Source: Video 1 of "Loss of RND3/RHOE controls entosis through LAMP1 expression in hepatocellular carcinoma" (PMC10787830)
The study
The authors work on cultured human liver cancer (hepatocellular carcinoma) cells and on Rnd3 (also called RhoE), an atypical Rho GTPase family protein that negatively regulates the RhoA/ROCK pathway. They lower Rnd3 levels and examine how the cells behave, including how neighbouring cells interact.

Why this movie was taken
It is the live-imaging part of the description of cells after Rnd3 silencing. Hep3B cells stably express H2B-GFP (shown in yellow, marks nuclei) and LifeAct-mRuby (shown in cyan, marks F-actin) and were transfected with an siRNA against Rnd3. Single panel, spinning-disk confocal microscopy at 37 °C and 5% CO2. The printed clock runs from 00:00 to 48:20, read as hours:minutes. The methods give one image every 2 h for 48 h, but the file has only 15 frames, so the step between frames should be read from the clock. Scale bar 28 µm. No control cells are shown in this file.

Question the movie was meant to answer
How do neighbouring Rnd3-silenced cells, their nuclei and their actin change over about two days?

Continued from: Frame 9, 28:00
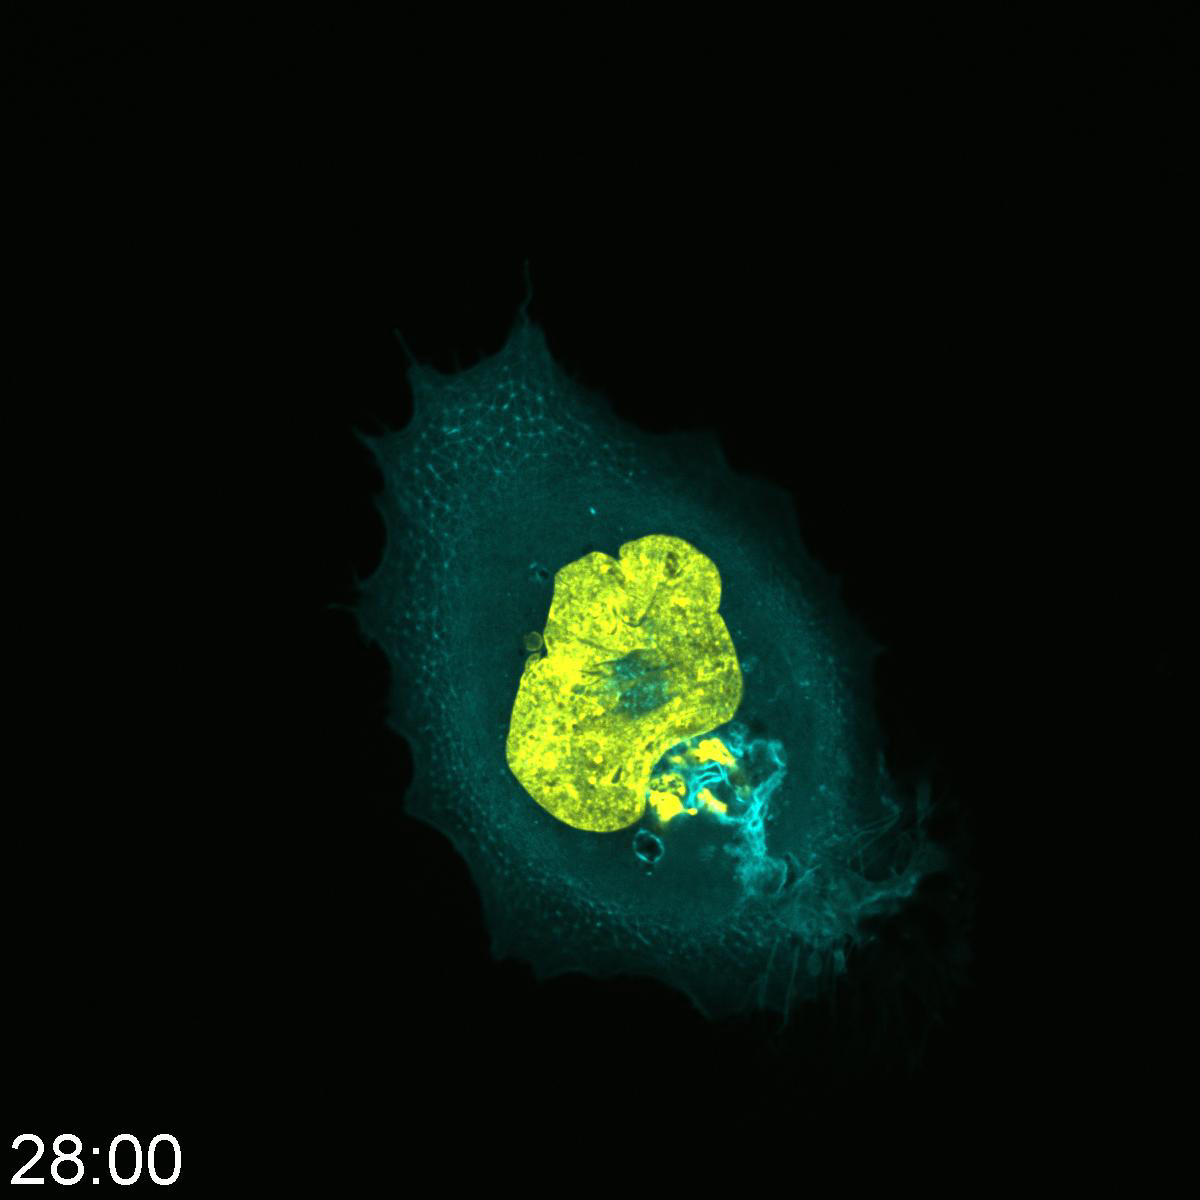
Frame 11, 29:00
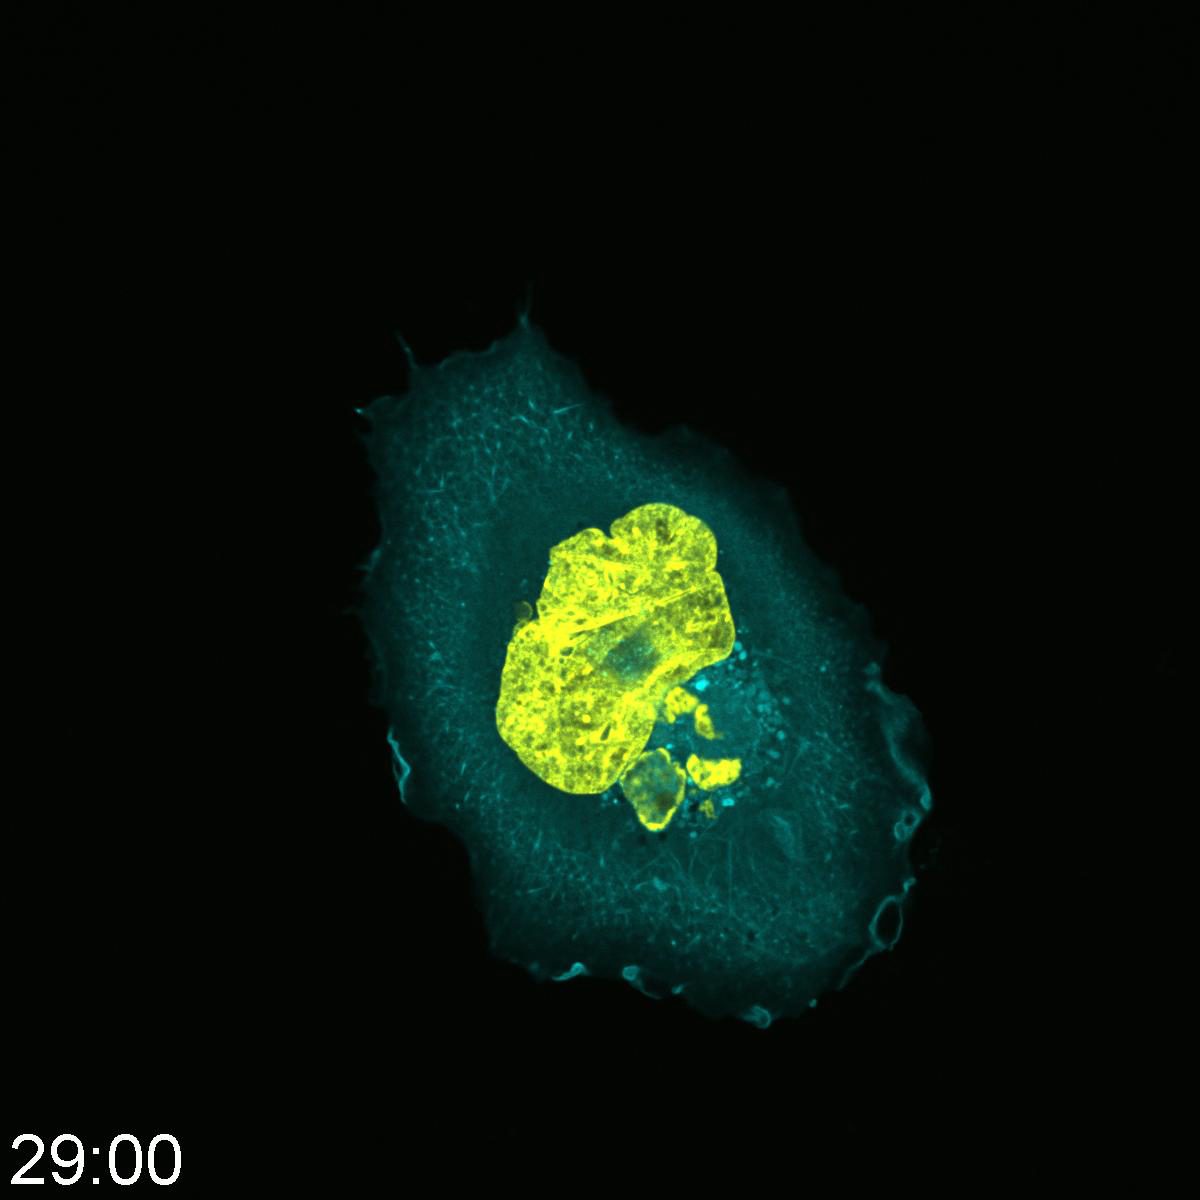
The giant cell now appears to have finished taking in its dead neighbour. Within 20 minutes the tangled LifeAct strands gave way to small vesicles around the chromatin fragments. By 29:00 the actin link and collapsed cytoplasm outside were gone, and the giant cell's cytoplasm surrounded the remains in this plane. Complete enclosure thus seems to have come only after death began. But the living cell's nuclei and rounded body were already deep in the cup, so an entotic entry completed as uptake of a corpse fits better than engulfment of a corpse from the start, though remains lying above or below the cell are not excluded.

One nuclear fragment became a rounded body with H2B at its rim, then turned angular; peripheral chromatin condensation fits apoptosis without proving it, and its larger outline may reflect swelling or rotation into focus. The fragments stay H2B-GFP-positive but slightly dimmer, perhaps from early acidification, which quenches GFP more than mRuby.

The giant cell has reoccupied the neighbour's side with ruffles and LifeAct-lined loops, and its punctate network has become short filaments. Its folded nucleus keeps interphase texture and its dent.

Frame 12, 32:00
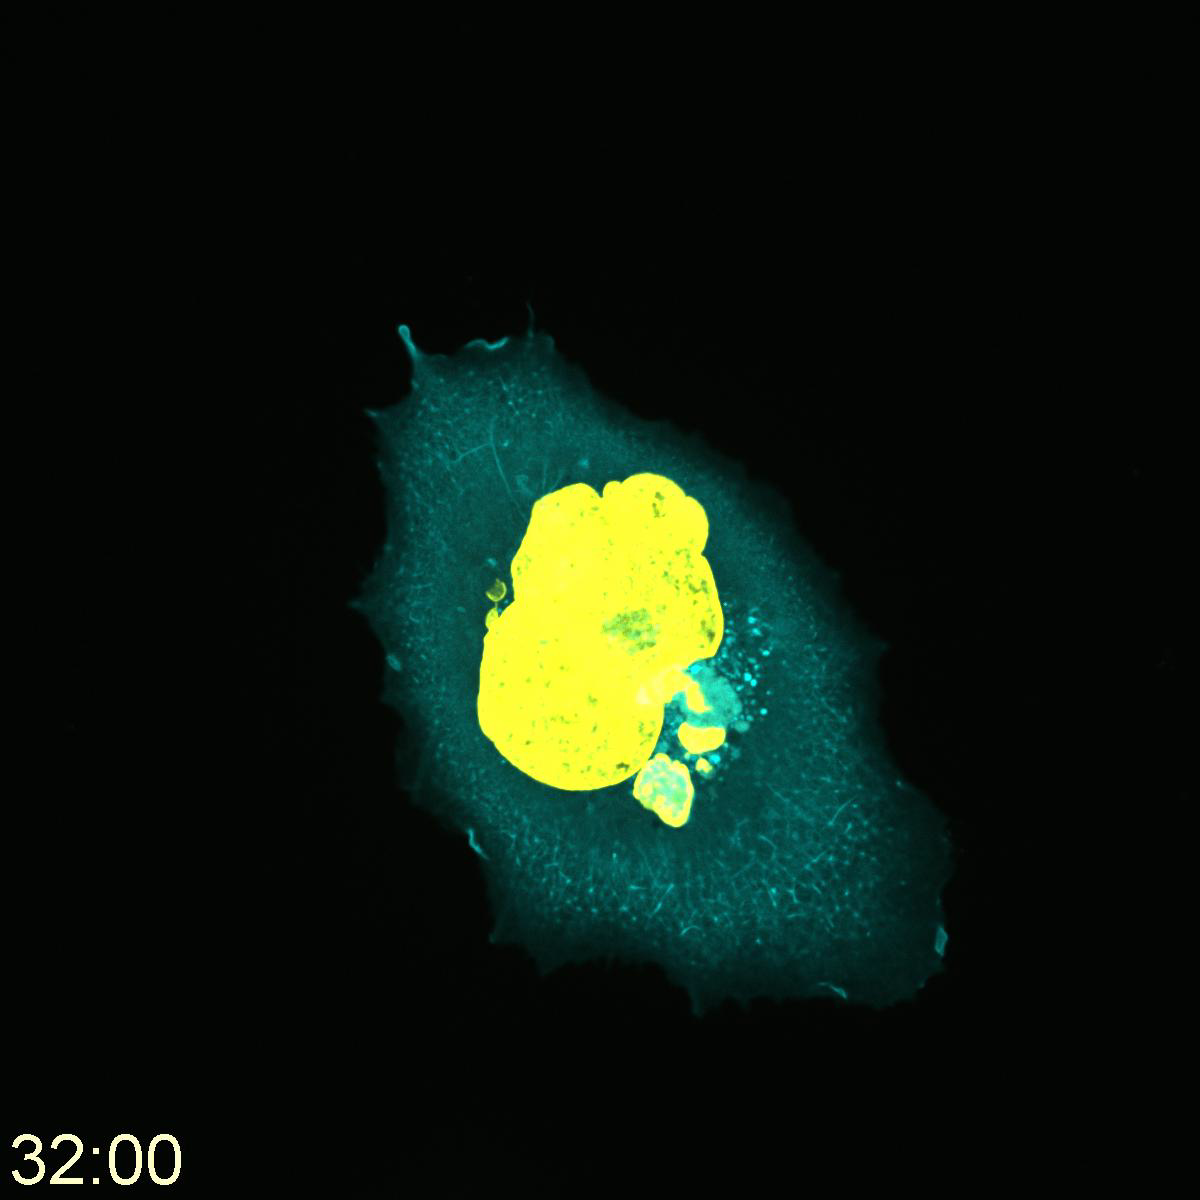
The giant cell has settled around its dead neighbour's remains and is probably processing them. The chromatin fragments have become smoother and more compact, still lodged against the giant nucleus. A more distinct, rounded LifeAct-positive body lies among them, with brighter, more discrete vesicles alongside, and the largest fragment holds both markers inside an H2B-rich rim. This would fit corpse cytoplasm and chromatin packed into maturing phagosomes, which dynein usually carries toward the nucleus, although no membrane or lysosome marker confirms it. Persistent H2B-GFP means digestion is incomplete.

H2B-GFP is now saturated, so the giant nucleus's lost texture is not evidence of condensation, and the earlier idea of GFP quenching cannot be tested. Its lobed outline and dent persist without mitotic rounding. A small H2B-positive body beside it appears tethered by a thin thread, suggesting a nuclear bleb or chromatin bridge.

The giant cell's edge has quietened: most ruffles and loops are gone, leaving a scalloped, still-spread margin.

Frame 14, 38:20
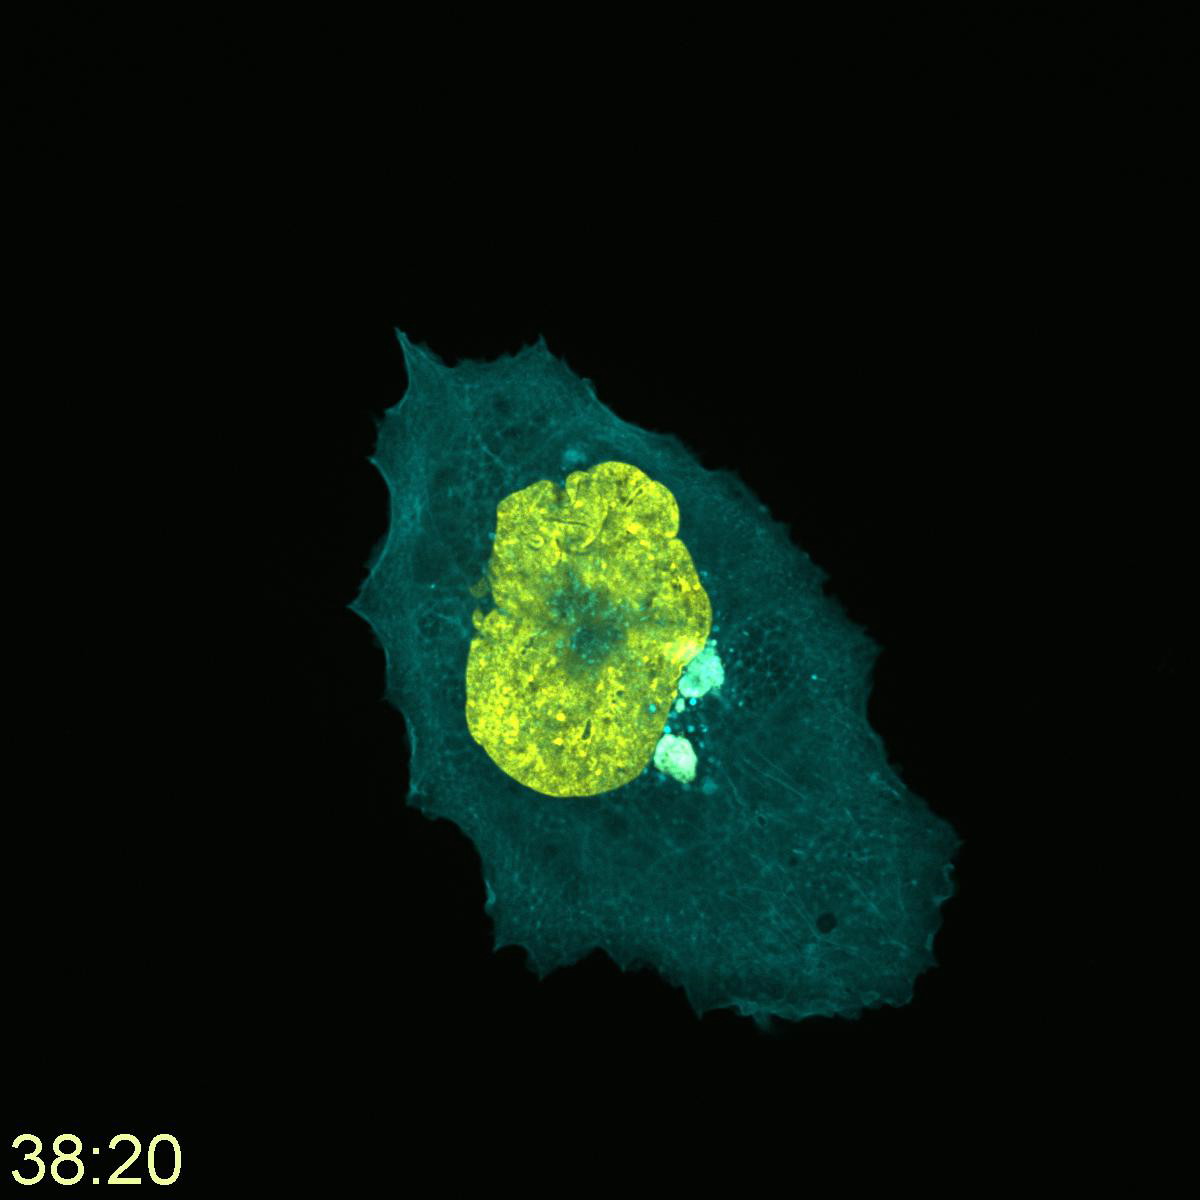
The giant cell is digesting and packing down its neighbour's remains while staying spread and in interphase. By 37:00 the separate chromatin fragments and rounded LifeAct-positive body had become two compact masses beside its nucleus, with H2B-GFP and LifeAct-mRuby intermixed; the H2B-rich rim is gone and fewer vesicles surround them. This fits phagolysosomes breaking down corpse structure, though their contents are unproven. By 38:20 H2B-GFP in the masses is dimmer while mRuby is not, which could suggest acid quenching of GFP. But the giant nucleus has dimmed to a similar extent, so acidification is not shown. About ten hours after the neighbour's chromatin broke up, both masses are still 7–8 µm across, so clearance is not complete.

The giant nucleus's dent has mostly flattened as the remains shrank, so pressure probably contributed to it, and the nuclear outline is now roughly 30% larger than at 29:00. Flattening of the nucleus or DNA replication without division could explain that growth. With saturation gone, interphase texture, folds and the actin-speckled hollow are visible again.

Fine fibres and concave edges between pointed, probably adhesive corners now replace short LifeAct ridges. They suggest an anchored, tensioned cortex, although a lower focal plane could also expose these fibres.

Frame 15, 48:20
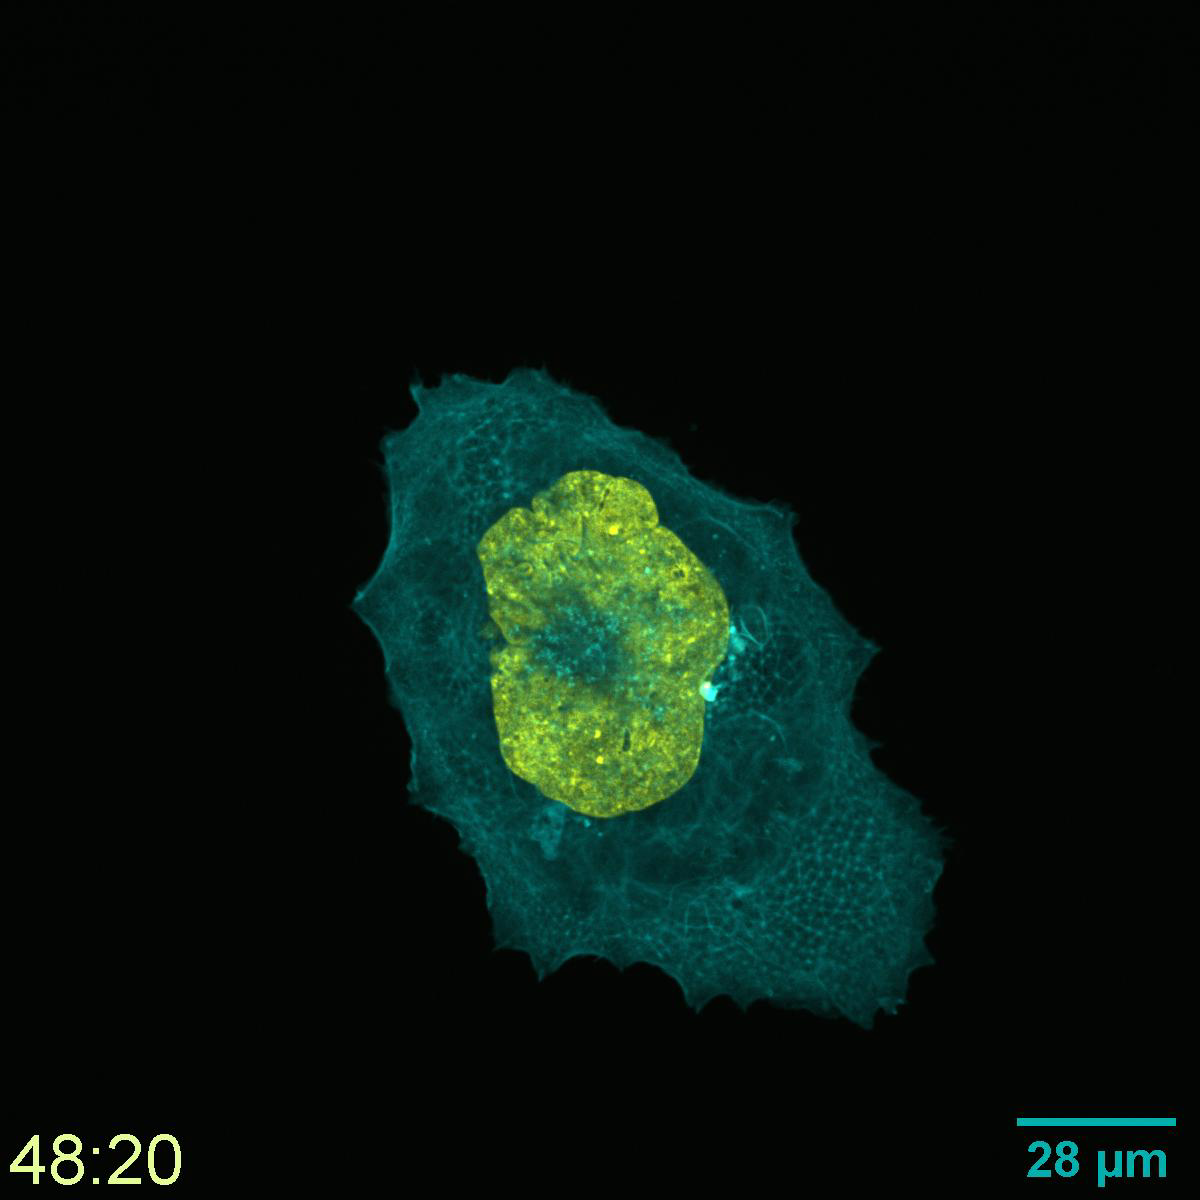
The giant cell has nearly finished clearing its neighbour. Over ten hours the two masses, each 7–8 µm across, dwindled to one body of about 3 µm and a few mRuby-rich fragments beside the nucleus. The 3 µm body still carries H2B-GFP about as bright as the giant nucleus it touches, while the other fragments have little. Most corpse chromatin has therefore gone, as expected from lysosomal breakdown, and the loss of H2B signal from the fragments may include acid quenching; expulsion or movement out of focus could contribute.

The giant nucleus has a shallow notch at the remnant, so a persistent fold or a cytoskeletal pull may help hold its shape there. Its H2B-GFP is dimmer, perhaps from bleaching, but interphase texture and the actin-speckled hollow remain. Its outline is now about 2,000 µm², against about 1,300 µm² at the start. Extra DNA replication or flattening could produce this, and the cell did not end with two nuclei.

LifeAct now marks polygonal lattices across much of the cytoplasm, resembling the cross-linked actin networks known in other spread cells. Some pointed corners have stayed put, suggesting stable adhesion. The survivor ends alone in the field, spread and undivided; without controls, Rnd3's role remains untested here.

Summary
Each Hep3B cell's actin cortex sets its tension and its grip on neighbours. Rnd3 normally restrains RhoA/ROCK, so silencing it should favour contractility, but by 10:20 the giant cell's thick cables had thinned and fibres lay instead along its contact with a binucleate neighbour. A single-nucleus neighbour had left the field or died by 21:00, unseen. By then the binucleate cell's nuclei sat in a pocket in the giant cell. Their distance from the giant nucleus, about 63 µm at 00:00 and 10:20, fell to 51 µm at 21:00 and 35 µm at 26:00, within a smooth LifeAct rim that dented the giant nucleus. At 27:40–28:00 the neighbour's chromatin clumped and broke up and its cytoplasm collapsed; the mode of death is not reported by any marker. By 29:00 the giant cell apparently surrounded the remains. These became two compact masses by 37:00, still 7–8 µm across at 38:20, then a roughly 3 µm remnant by 48:20, probably through lysosomal digestion. The giant cell survived undivided, its lobed interphase nucleus over 50% larger in outline. Thus a living neighbour largely entered another cell, began to die, and was then enclosed and digested.

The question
The movie answers this partly. The neighbours moved from side-by-side contact (00:00–10:20) to progressive entry (21:00–26:00), death of one (27:40–28:00), apparent closure (29:00) and near-complete clearance (32:00–48:20). The entering nuclei deformed and then fragmented, while the giant nucleus folded, dented and enlarged. Actin shifted from thick cables to meshwork, a rim around the entering nuclei and finally polygonal lattices. The authors call this entosis, with internalisation at 21 hours and degradation lasting almost ten; liver cancer cells are reported to undergo entosis when Rnd3 is silenced (PMC11059358). The live entry fits that reading, but in this plane the cup was still open when death began, and remains were visible beyond ten hours. A single plane, no membrane marker and long gaps leave overlap, invasion and engulfment incompletely separated. With one event and no controls, the movie cannot show that Rnd3 loss caused it.

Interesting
First, the neighbour began dying while strands still joined it to cytoplasm outside. Entry may trigger death, or an already failing cell may be taken in. In other entotic cells lysosomal death predominates and apoptosis is the alternative (PMC7822940). I am fairly sure of the order in this plane, not of the cause. Z-stacks with membrane, caspase and LC3 or pH reporters, with caspase or ROCK inhibition, would test it.

Second, the host has a huge folded nucleus, an actin-speckled hollow and small H2B-positive bodies. The shape and growth are clear; polyploidy is probable. RhoA and ROCK are known to act in the entering cell, not the host (PMC11059358), so if both cells lost Rnd3, another difference, perhaps size or stiffness, must set the roles. DNA content, lamin and centrosome staining, plus host frequency by ploidy, would test it.

Third, a dotted, lattice-like LifeAct pattern is already present near the giant cell's edge at 21:00–23:40. It is clear at 28:00, broken up at 26:00 and 29:00–32:00, patchy at 37:00–38:20 and extensive at 48:20. It could be a reversible geodesic actin network that redistributes tension, or a network moving through focus. I am sure of the pattern, unsure of its dynamics. Z-stacks with α-actinin and myosin II markers, then ROCK inhibition, would distinguish these.

